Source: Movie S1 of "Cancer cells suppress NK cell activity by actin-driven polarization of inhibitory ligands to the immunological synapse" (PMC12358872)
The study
The authors put human MDA-MB-231 breast cancer cells together with human NK cells and examine the actin cytoskeleton on the cancer cell side of the contact (the immunological synapse), and how it relates to surface ligands and to the NK cell's response.

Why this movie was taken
It is one of a set of live confocal recordings of untreated cancer cells with primary NK cells isolated from healthy donors. The cancer cells stably express Emerald-LifeAct, which labels F-actin (green). NK cells are stained with the dye CMRA (red). SYTOX Blue in the medium (cyan) marks dead cells. The left panel shows the colours over what looks like a transmitted-light image; the right panel shows the F-actin signal alone in pseudocolour (no colour key is visible). NK cells were added at the start of the recording, at 37 °C. Frame interval, total duration and scale are not given, and no clock or scale bar is visible in the first and last frames.

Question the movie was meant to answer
Does F-actin in the cancer cell change in amount or distribution when NK cells are present, and if so where, when and for how long?

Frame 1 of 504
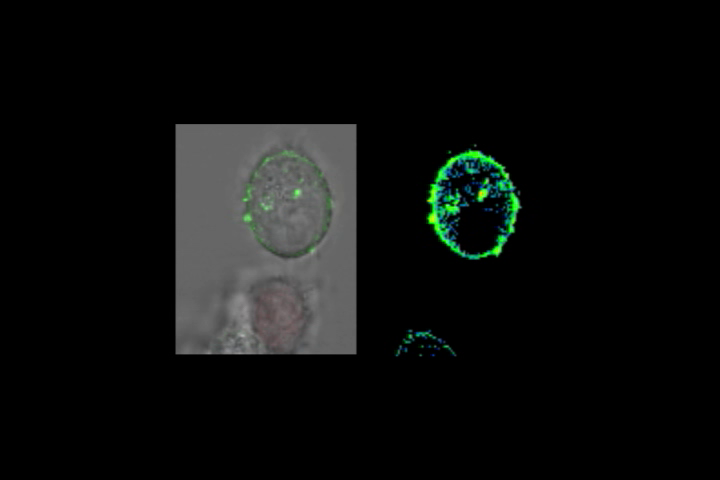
The cancer cell is in its pre-contact state: its actin cortex forms a thin shell around a rounded body, and the CMRA-stained NK cell lies just beyond one pole, separated by a visible gap in this plane. LifeAct marks F-actin as a nearly continuous rim with small bright patches and short protrusions, mostly on the flanks. The rim facing the NK cell is thin and not enriched, a useful baseline. Brighter internal clusters may be actin on vesicles or near the Golgi, and the large signal-poor region is probably the nucleus. A second, more weakly labelled cancer cell lies beside the NK cell, possibly touching it. No SYTOX signal is evident, so neither cancer cell shows the membrane permeability that marks death.

In general, NK cells weigh activating against inhibitory ligands on a target, and if activation wins they form a synapse and release perforin and granzymes toward it. Actin on the NK side is known to support this. The target's cortex can also remodel, which could alter ligand display, membrane stiffness or lytic damage. The movie tests whether F-actin in the cancer cell builds up or thins at the contact, for how long, and whether the cell survives.

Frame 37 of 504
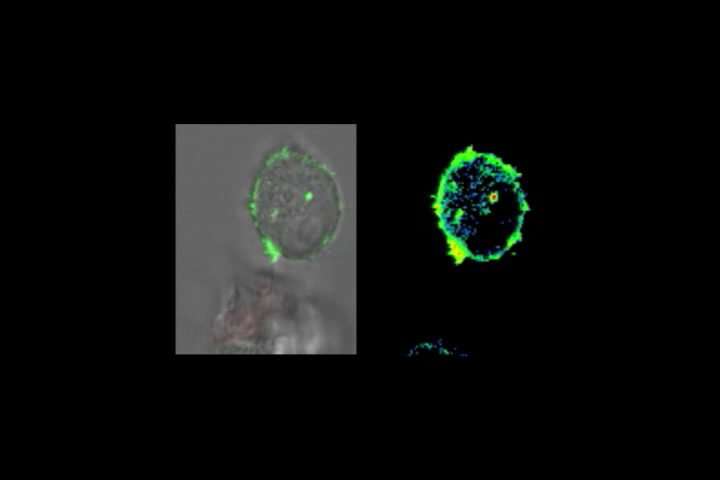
The cancer cell now concentrates F-actin on the flank of its NK-facing pole, where a tuft of LifeAct-rich protrusions appears within a single recorded image by frame 27 (each image is held for about five movie frames) and is broader and brighter by frame 37. Until then its cortex mostly turned over in place: patches formed and faded on one flank, small foci flickered on the NK-facing rim at frame 13, and the pole away from the NK cell thickened in the same image as the tuft, so local actin assembly is not by itself a response to contact.

The NK cell has meanwhile changed from rounded to irregular and spread, as a crawling, probing cell would. In the two images covering frames 23–31 a thin, veil-like extension reaches alongside the cancer cell, just before and as the tuft forms, then pulls back. It is probably NK membrane, though its CMRA signal is too weak to be sure. A brief touch could have triggered local actin polymerization, but chance ruffling remains possible, since no stable contact is visible in this plane. The cancer cell shows no SYTOX signal.

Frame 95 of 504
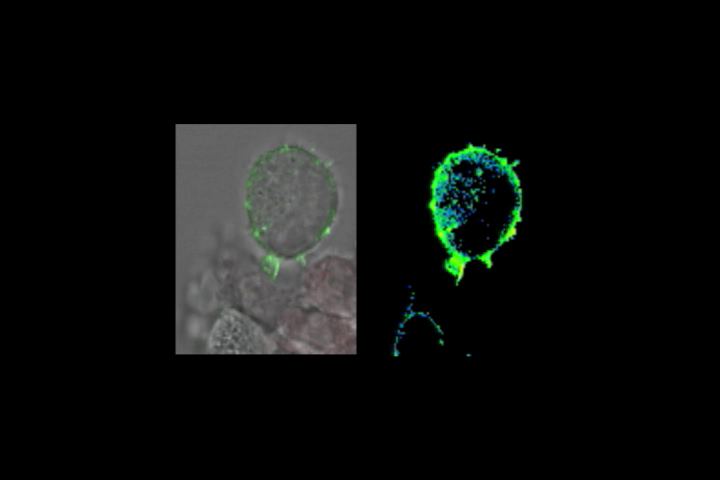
The cancer cell now reaches toward a growing group of NK cells with two F-actin-rich protrusions. The earlier tuft did not last: it shrank at frame 47, regrew by frame 51, flattened into the cortex at frame 56, and only a compact patch remained by frame 66. At frame 75 actin thickened instead as a low band along the flank beside the pole, without protruding, and by frame 80 this too had thinned, so both early build-ups were transient. More CMRA-stained NK cells gathered from about frame 51. By frame 85, with NK cells close to the pole, a second LifeAct-rich protrusion formed at nearly the same site, no larger than the first. By frame 95 it is lobed and pointed and appears to touch a faintly stained NK cell, while a smaller one faces a second NK cell.

The return of actin as NK cells close in fits a local response to contact, perhaps branched actin polymerization through Arp2/3; in other breast cancer cells the synaptic actin build-up is linked to the Arp2/3 regulators CDC42 and N-WASP [PMC10585106]. A ruffle-prone site is the alternative. The rim between the protrusions stays thin, so this is not yet a broad synaptic actin layer. The bright internal actin cluster has faded or left the plane, and no SYTOX signal is evident.

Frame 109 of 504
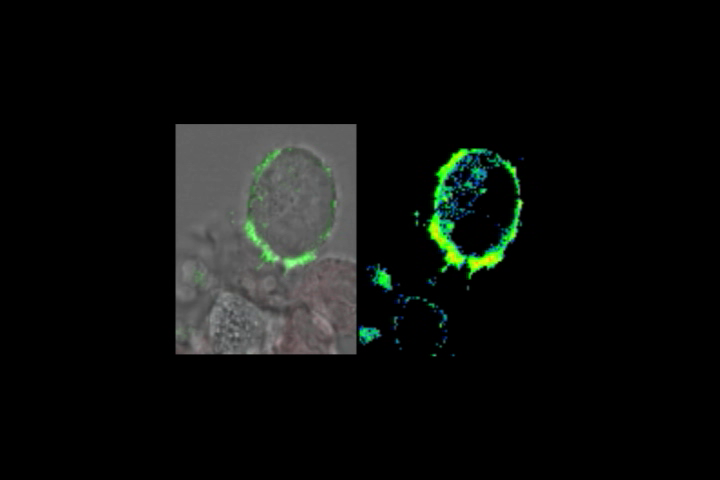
The cancer cell turns its separate protrusions into a broad F-actin crescent facing the NK cells, the first build-up here that resembles a synaptic actin layer. By frame 100, LifeAct signal bridges the thin rim between the two protrusions. By frame 104 it peaks in a dense wedge at the pole, while fine spikes sprout along the adjoining flank. By frame 109 the protrusions have largely flattened into a thick cortex over pole and flank, split by a narrow gap, with one segment against the CMRA-stained NK cell, which now appears to touch it.

This spread along the NK-facing side favours contact-driven assembly over one ruffle-prone site, probably by new polymerization plus cortical flow. Actin also thickens on a flank away from the NK cells, so the response is not exclusive to contact.

Detached LifeAct patches among the neighbouring cells could be cancer-cell fragments, perhaps taken up by NK cells, or out-of-plane processes. No SYTOX signal is evident, so the cell shows no sign of lethal permeabilization.

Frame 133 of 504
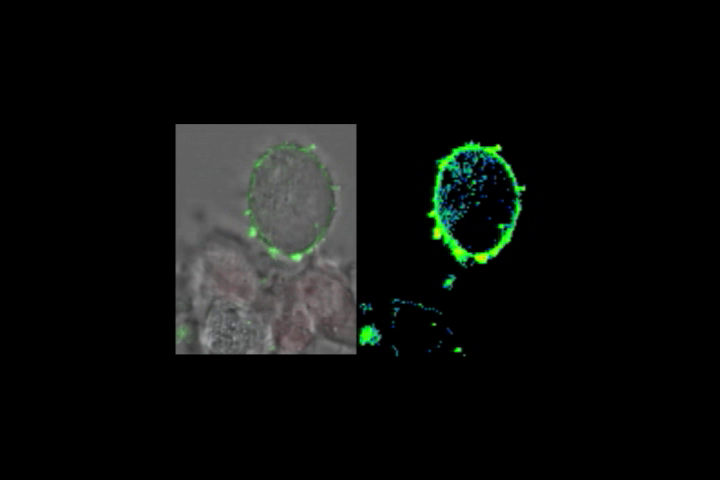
The cancer cell breaks its broad actin crescent into a few F-actin foci on a thin cortex, so this synapse-like layer was also transient, though the NK-facing rim still carries about twice its starting LifeAct signal. The gap in the crescent had closed by frame 114. Around frames 119–125 a CMRA-stained NK cell spread along the pole, and LifeAct signal stayed as a continuous but thinner band there. By frames 129–133 the NK cells had drawn back or rounded up, and the band had shrunk to spots.

The loss came in two steps, together roughly halving the signal since frame 109. The larger step was complete by frame 119, while the NK cell was spreading against the pole, and only the second followed its withdrawal. Loss of contact therefore cannot be the whole cause; compaction or clearing under the NK cell may have begun it, with filament disassembly outpacing new polymerization afterwards. The strongest protrusion at frame 125 also stood on the flank, away from any clearly stained NK cell.

A lobe reaching toward the NK cells at frame 129 is gone by frame 133, when a detached LifeAct patch lies beyond it, perhaps a shed tip or an out-of-plane process. Short spikes now dot the far flanks. No SYTOX signal is evident, so the NK cell's contact has not visibly permeabilized the cancer cell.

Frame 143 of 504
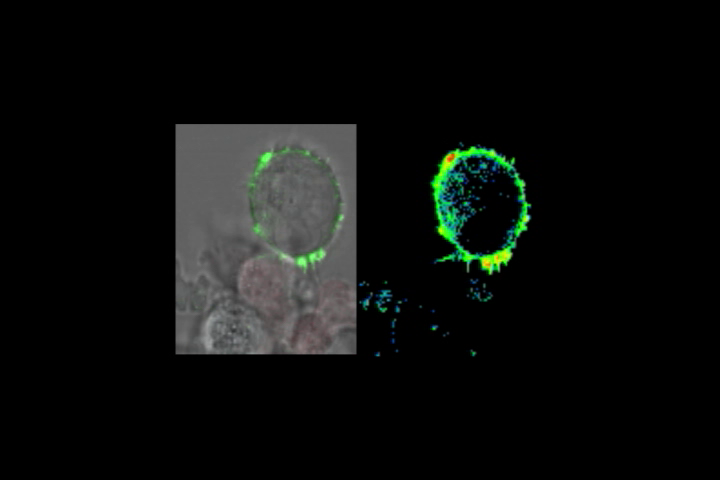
The cancer cell rebuilds F-actin at its NK-facing pole, but the actin ends up beside the nearest NK cell rather than against it. As that CMRA-stained cell approaches, by frame 138, the separate foci have merged into a thicker band across the pole. By frame 143 the NK cell appears to press against one side of the pole, where the cancer cell's flank is straighter and its rim thin. The dense LifeAct signal now lies on the other side, bearing spikes that point between NK cells.

From the contact edge, a thin LifeAct-positive process extends over the NK cell, perhaps a filopodium or a membrane tether pulled out by the moving NK cell. Actin may have been cleared from the contact or displaced by cortical flow, though a single plane could miss actin above or below.

The brightest patch forms at the opposite pole, where spikes at frame 138 give way to a compact mass, so strong assembly still does not require visible contact. No SYTOX signal is evident.

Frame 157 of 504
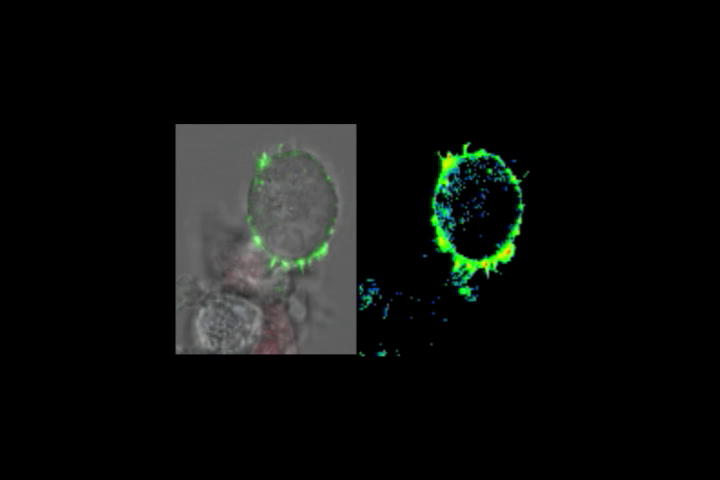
The cancer cell sustains its F-actin layer at the NK-facing pole and extends it toward the nearest NK cell, instead of dismantling it as before. The thin process over that cell is gone by frame 148, so it was short-lived. At frame 152 the LifeAct rim is interrupted where the CMRA-stained NK cell abuts the pole, with thicker actin on both sides. By frame 157 a thin rim nearly bridges this gap, and a new spiky cluster stands beside it.

The gap fits brief local clearing at the contact followed by reassembly, though a tilt of the membrane out of this plane could mimic it. The NK cell meanwhile turns irregular, as if spreading or crawling against the flank.

A detached LifeAct-rich body, bright by frame 152, lies closer to the pole by frame 157, joined by faint signal. It is probably a cancer-cell fragment or an out-of-plane process, and its approach argues against a freshly shed tip drifting away.

The opposite pole still cycles between patches and spikes without visible NK contact. No SYTOX signal is evident.

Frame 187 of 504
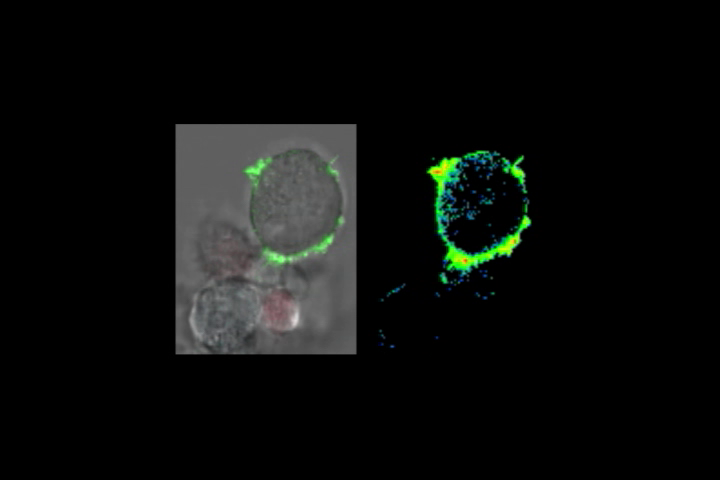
The cancer cell consolidates F-actin into a continuous crescent at its NK-facing pole and keeps it even as the nearest CMRA-stained NK cell loosens its contact. By frame 162 the gap at that contact has closed and dense LifeAct signal lies beside the NK cell, supporting brief clearing followed by reassembly. From frame 172 that NK cell sits farther along the flank and the second one rounds up, yet the two actin foci persist; a band joining them is thickest at frame 177, then thins without breaking by frame 187. This weakens the earlier idea that the layer needs continued engagement, although pale, weakly stained bodies still touch the pole and could be NK cells.

Spikes on the outer focus, on the flank away from the first NK cell, repeatedly extend and flatten, suggesting ongoing polymerization. The detached actin body becomes continuous with the pole around frame 177, then fades, so it was probably a cancer-cell process partly out of plane.

Away from the NK cells, the opposite pole builds a pointed protrusion and carries about as much LifeAct per length of cortex as the NK-facing side by frame 187, so the cell is active at both ends rather than polarized toward the NK cells. The cancer cell shows no SYTOX signal; the granular neighbour has a faint bluish tint, too weak to call death.

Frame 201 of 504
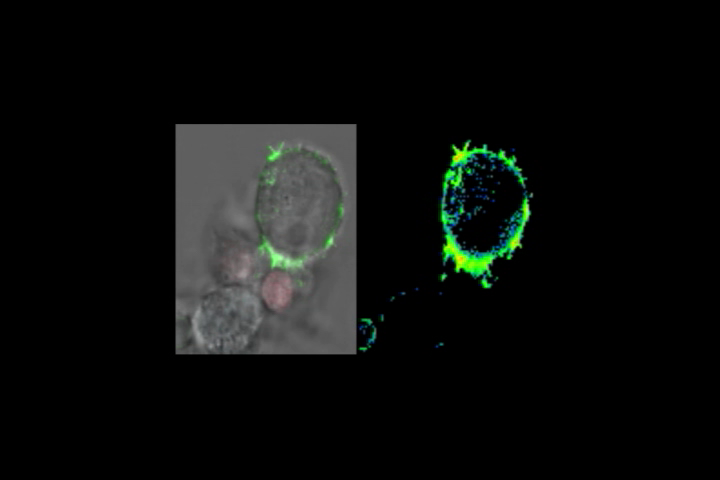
The cancer cell gathers the F-actin of its crescent into a dense wedge at the NK-facing pole as the second, rounded CMRA-stained NK cell moves in. LifeAct signal thickens and sprouts short spikes at frame 192, then peaks at frame 196 in a block pointing at that NK cell, while the outer focus on the flank shrinks to a narrow spike. By frame 201 the NK cell appears to abut the wedge, which is still thick but less intense.

Because the build-up starts before this NK cell visibly touches, it may respond to the pale bodies already at the pole, to contact out of plane, or to cortical flow from the flank. Unlike the earlier contact with a cleared rim, actin now lies directly at the interface, so clearing is not a fixed outcome.

The cancer cell also elongates along this axis, perhaps through cortical tension or adhesion. Its opposite pole still reshapes its protrusion into fine, filopodia-like spikes without visible NK contact. It shows no SYTOX signal.

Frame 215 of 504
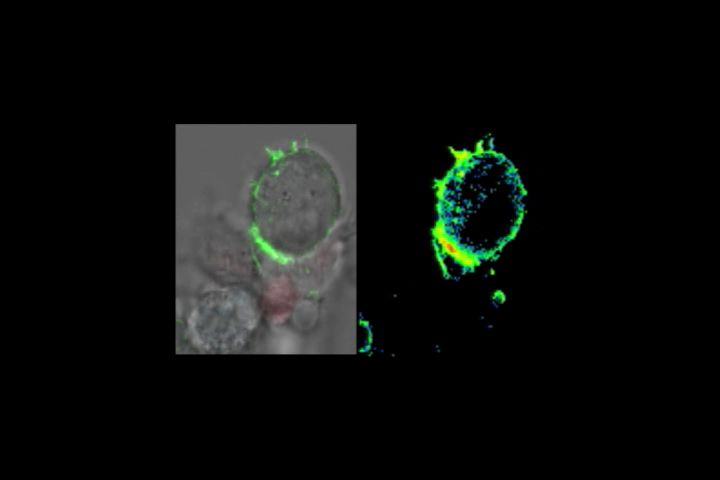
The cancer cell remodels its actin wedge into a compact, smooth band on one side of the NK-facing pole. The wedge first loosens, then between two successive images, at frame 210, LifeAct signal rises sharply at the outer flank, here the side facing the first NK cell and opposite the spike of frame 201, and bridges to the pole. By frame 215 the protrusions have flattened into a thick layer that peaks mid-band. Such flattening probably combines new polymerization with contractile compaction, or pressure from a cell pushing against it.

The band faces a pale body and the spread, faintly CMRA-stained first NK cell, whereas the second has moved back slightly. Another weakly stained NK cell spreads along the other flank from frame 210, and there the rim thins and loses its spikes. NK contact therefore coincides with opposite outcomes on one cell, perhaps reflecting contact maturity or actin drawn toward the band.

A thin process again trails from the band's outer edge, probably a filopodium or tether. The opposite pole's focus peaks in the single image at frames 205–209, then weakens while its spikes persist. The cancer cell shows no clear SYTOX signal.

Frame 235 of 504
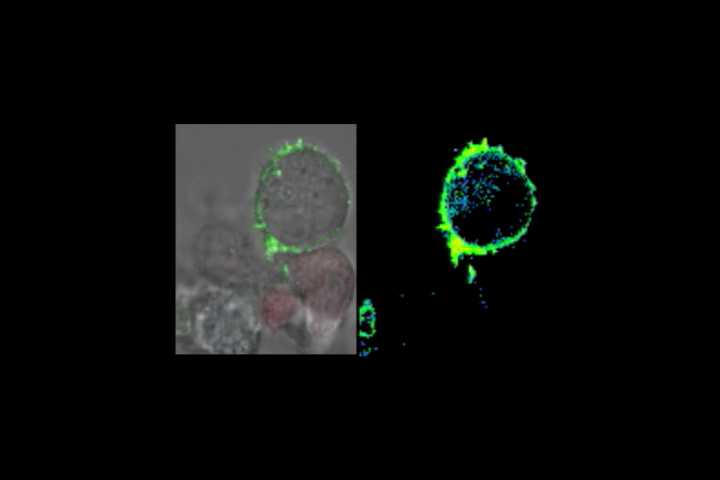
The cancer cell keeps its F-actin concentrated beside, rather than under, its most extensive NK contact. By frame 222 the smooth band has condensed into two foci, brightest at the outer corner of the pole, and by frame 225 they fuse into a dense plate. Meanwhile the CMRA-stained NK cell on the other flank shows a much larger profile and presses against the cancer cell, whose rim there straightens but stays thin through frame 232. This repeats the frame 143 pattern and supports local exclusion or flow of actin away from that contact, although NK pressure alone could flatten the rim without clearing it.

By frame 235 the plate has loosened into a weaker, spiky wedge. The NK cell is now pear-shaped, with its broad end toward the pole and a narrow rear, as in a polarized, crawling cell, and the cancer cell's flank has rounded again, suggesting an elastic cortex.

A detached LifeAct sliver near the wedge may be a process partly out of plane. Actin thickens again at the opposite pole, and the cancer cell shows no SYTOX signal.

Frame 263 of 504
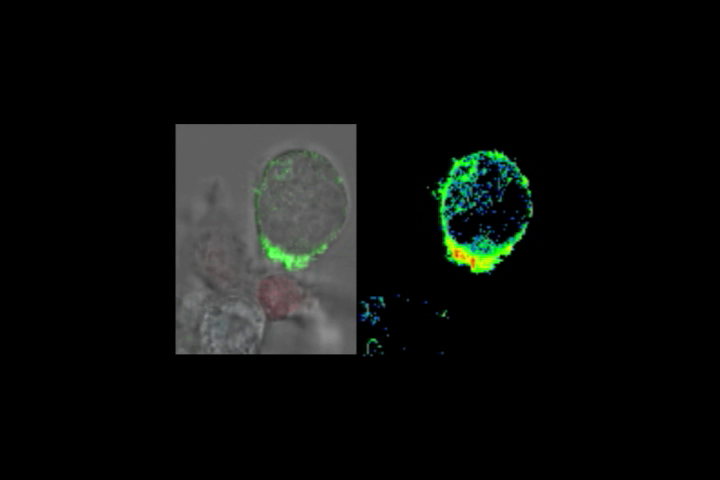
The cancer cell polarizes its F-actin into the strongest cap seen so far at the NK-facing pole, after its largest NK contact ends. The pear-shaped NK cell peels away by frame 244 and has largely left the field by frame 254. Meanwhile the wedge becomes two intense, pointed foci, and the earlier detached sliver is replaced by a connected protrusion at frame 240, so it was probably a process partly out of plane.

From frame 249 LifeAct signal spreads onto the vacated flank, first with spikes, then as a smooth crescent by frame 258. This refilling supports reversible local exclusion at that contact, though cortical flow unrelated to release could also explain it. By frame 263 the cap is thick and bulges toward the rounded CMRA-stained NK cell, still across a narrow gap, so visible contact is not needed to sustain it.

The opposite pole peaks around frames 244–249, then loses its spikes as the cap grows. The poles may compete for actin or its nucleators, although a focal shift could contribute. No SYTOX signal is evident in the cancer cell.

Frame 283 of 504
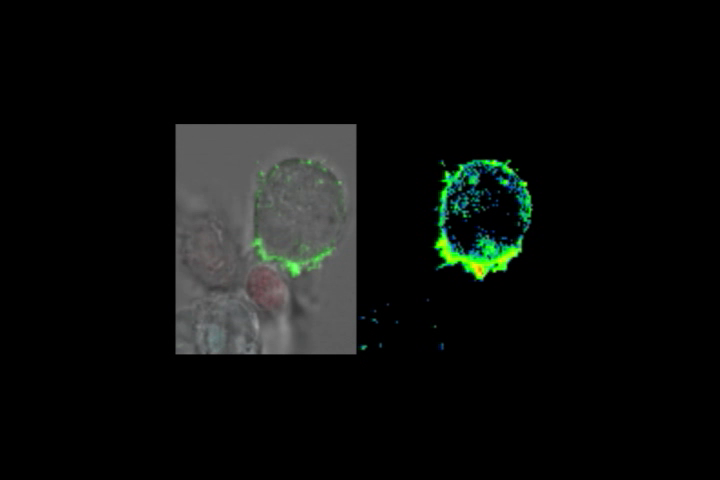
The cancer cell breaks its dense cap into active protrusions as the CMRA-stained NK cell closes the gap, then leaves its strongest actin beside that contact. By frame 270 a LifeAct-rich arm extends from the outer flank and a spike reaches past the NK cell. By frame 273 the spike has become a loop around an actin-poor space, probably a curling ruffle, while the arm has thinned to a filopodium-like process. The loop gives way to a branched protrusion by frame 280 and a short wedge by frame 283, so these structures turn over quickly.

The NK cell meanwhile elongates and slides toward the outer flank. It now abuts a thinner, slightly concave rim between two foci, and peak LifeAct signal has fallen, consistent with local thinning under NK pressure or actin redistribution to its edges.

The cancer cell shows no SYTOX signal. The granular neighbour's bluish tint is now a more distinct internal patch, making membrane permeabilization more likely there, though the patch is still faint and its cause is unseen.

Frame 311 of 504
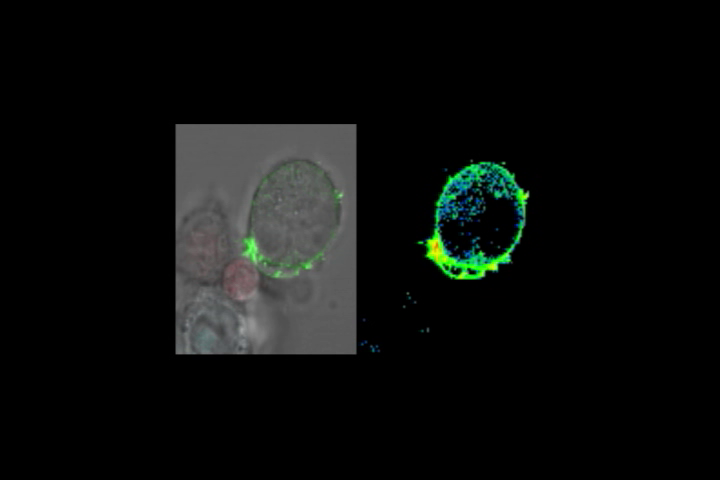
The cancer cell shifts its strongest F-actin from the pole to the outer flank, between the two CMRA-stained NK cells. The polar plate thins after frame 292, while the flank focus becomes a smooth pad by frame 297 and contracts into a dense, spiky knot by frame 311. The rounded NK cell slides the same way, from elongated to nearly spherical, and ends beside the knot. This matches a response that follows the NK cells, though cortical flow or local assembly could each produce it.

At the vacated pole, spikes at frames 302–306 give way to a thin LifeAct-positive arch over an actin-poor space, with the original cortex intact beneath. The arch is probably a curled ruffle formed as protrusions joined; a bleb rebuilding its cortex is the alternative.

The opposite pole quietens, though a small focus remains on the far flank. The cancer cell shows no SYTOX signal, and the granular neighbour's patch has not clearly brightened, so its death remains uncertain.

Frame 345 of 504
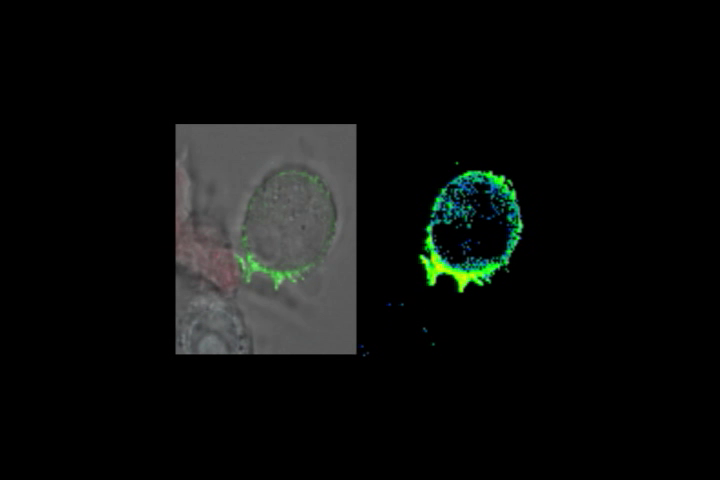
The cancer cell swaps its single flank knot for a broad, spiky F-actin layer running from the outer flank across the pole, as the rounded NK cell changes shape. The polar arch breaks into a ragged, branched protrusion by frame 317, which favours a curled ruffle over a bleb. The flank knot flattens to a pad by frame 328, then extends as an arm between the two NK cells at frame 334 and shortens to a knob by frame 339.

LifeAct signal meanwhile peaks at the pole, away from clearly stained NK cells, so the strongest assembly again does not mark the closest visible contact. By frame 345 a thick band joins both sites, with lower peaks, suggesting redistribution as well as new polymerization.

The CMRA-stained NK cell is now elongated, probably crawling or spreading, and its blunt end meets the flank spikes. Actin therefore lies at this contact rather than being cleared from it. The opposite pole stays thin, with about one-sixth as much LifeAct per length of cortex as the NK-facing side, so the cell is now strongly polarized. The cancer cell shows no SYTOX signal, and the neighbour's faint patch has not brightened, so its death remains unconfirmed.

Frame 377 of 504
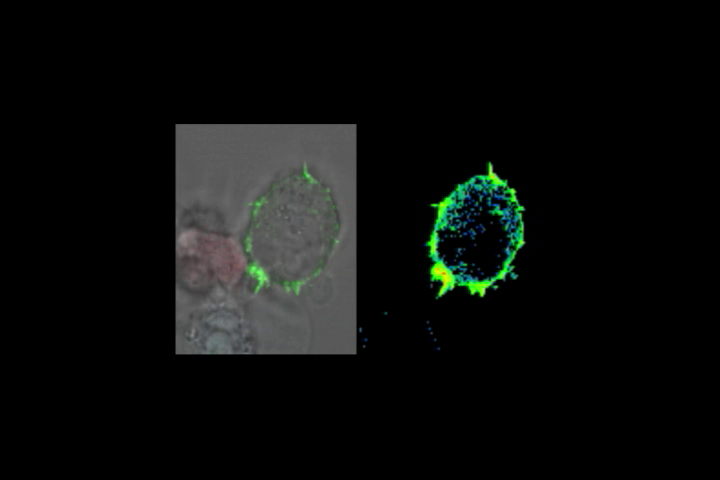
The cancer cell gathers its broad actin layer into a dense focus beside a lasting NK contact. The blunt end of the CMRA-stained NK cell stays near or against the outer flank while LifeAct signal there thickens by frame 356, extends along the flank by frame 361 and peaks at the corner nearest the NK cell at frames 366–372. By frame 377 the focus is a compact wedge with a trailing spike, and the pole keeps only a small tuft. This is the clearest match so far between persistent contact and local F-actin, probably through assembly plus cortical flow from the pole. The NK cell also becomes rounder. Spikes elsewhere, including one at the opposite pole, show continued contact-independent assembly.

The granular neighbour appears to balloon: a clear sphere at its edge from frame 350 grows into a large, pale dome. With its bluish tint, this strengthens the case for lytic death, though not its cause. Some pale bodies noted earlier may therefore have been blebs, not NK cells. The LifeAct-bright cancer cell remains without SYTOX signal.

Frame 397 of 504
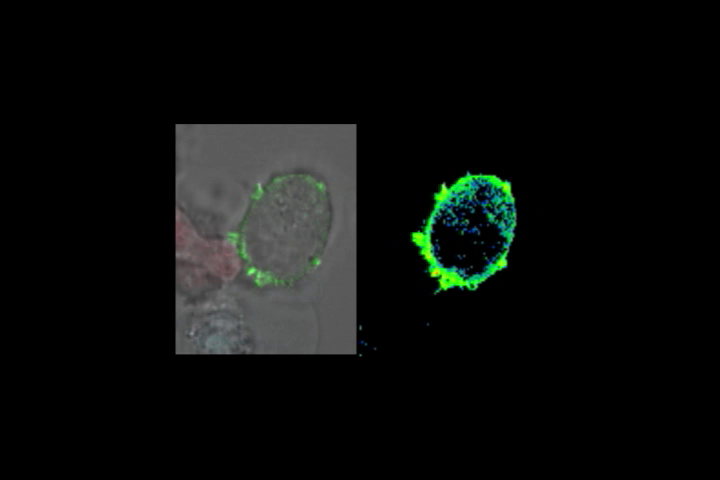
The cancer cell spreads its dense F-actin focus into a layer lying directly against the NK cell, then breaks it up around the contact. The wedge loses its long spike and compacts by frame 384. At frame 387 LifeAct signal peaks farther up the flank, in a thick pad facing the CMRA-stained NK cell, and by frame 394 a smooth band runs from that contact to the pole. This strengthens the link between persistent contact and local actin, probably through assembly at the interface plus cortical flow.

By frame 397 the NK cell has narrowed toward the cancer cell, as if pushing or pulling on it. Actin now stands in a knob at one edge of the contact and a spiky tuft at the other, with a thinner rim between, so the layer may be starting to clear or redistribute.

The opposite pole loses its long spike, but a new focus on the adjoining flank shows that contact-independent assembly continues. The neighbour's pale dome enlarges further and its bluish tint persists; the LifeAct-bright cell shows no SYTOX signal.

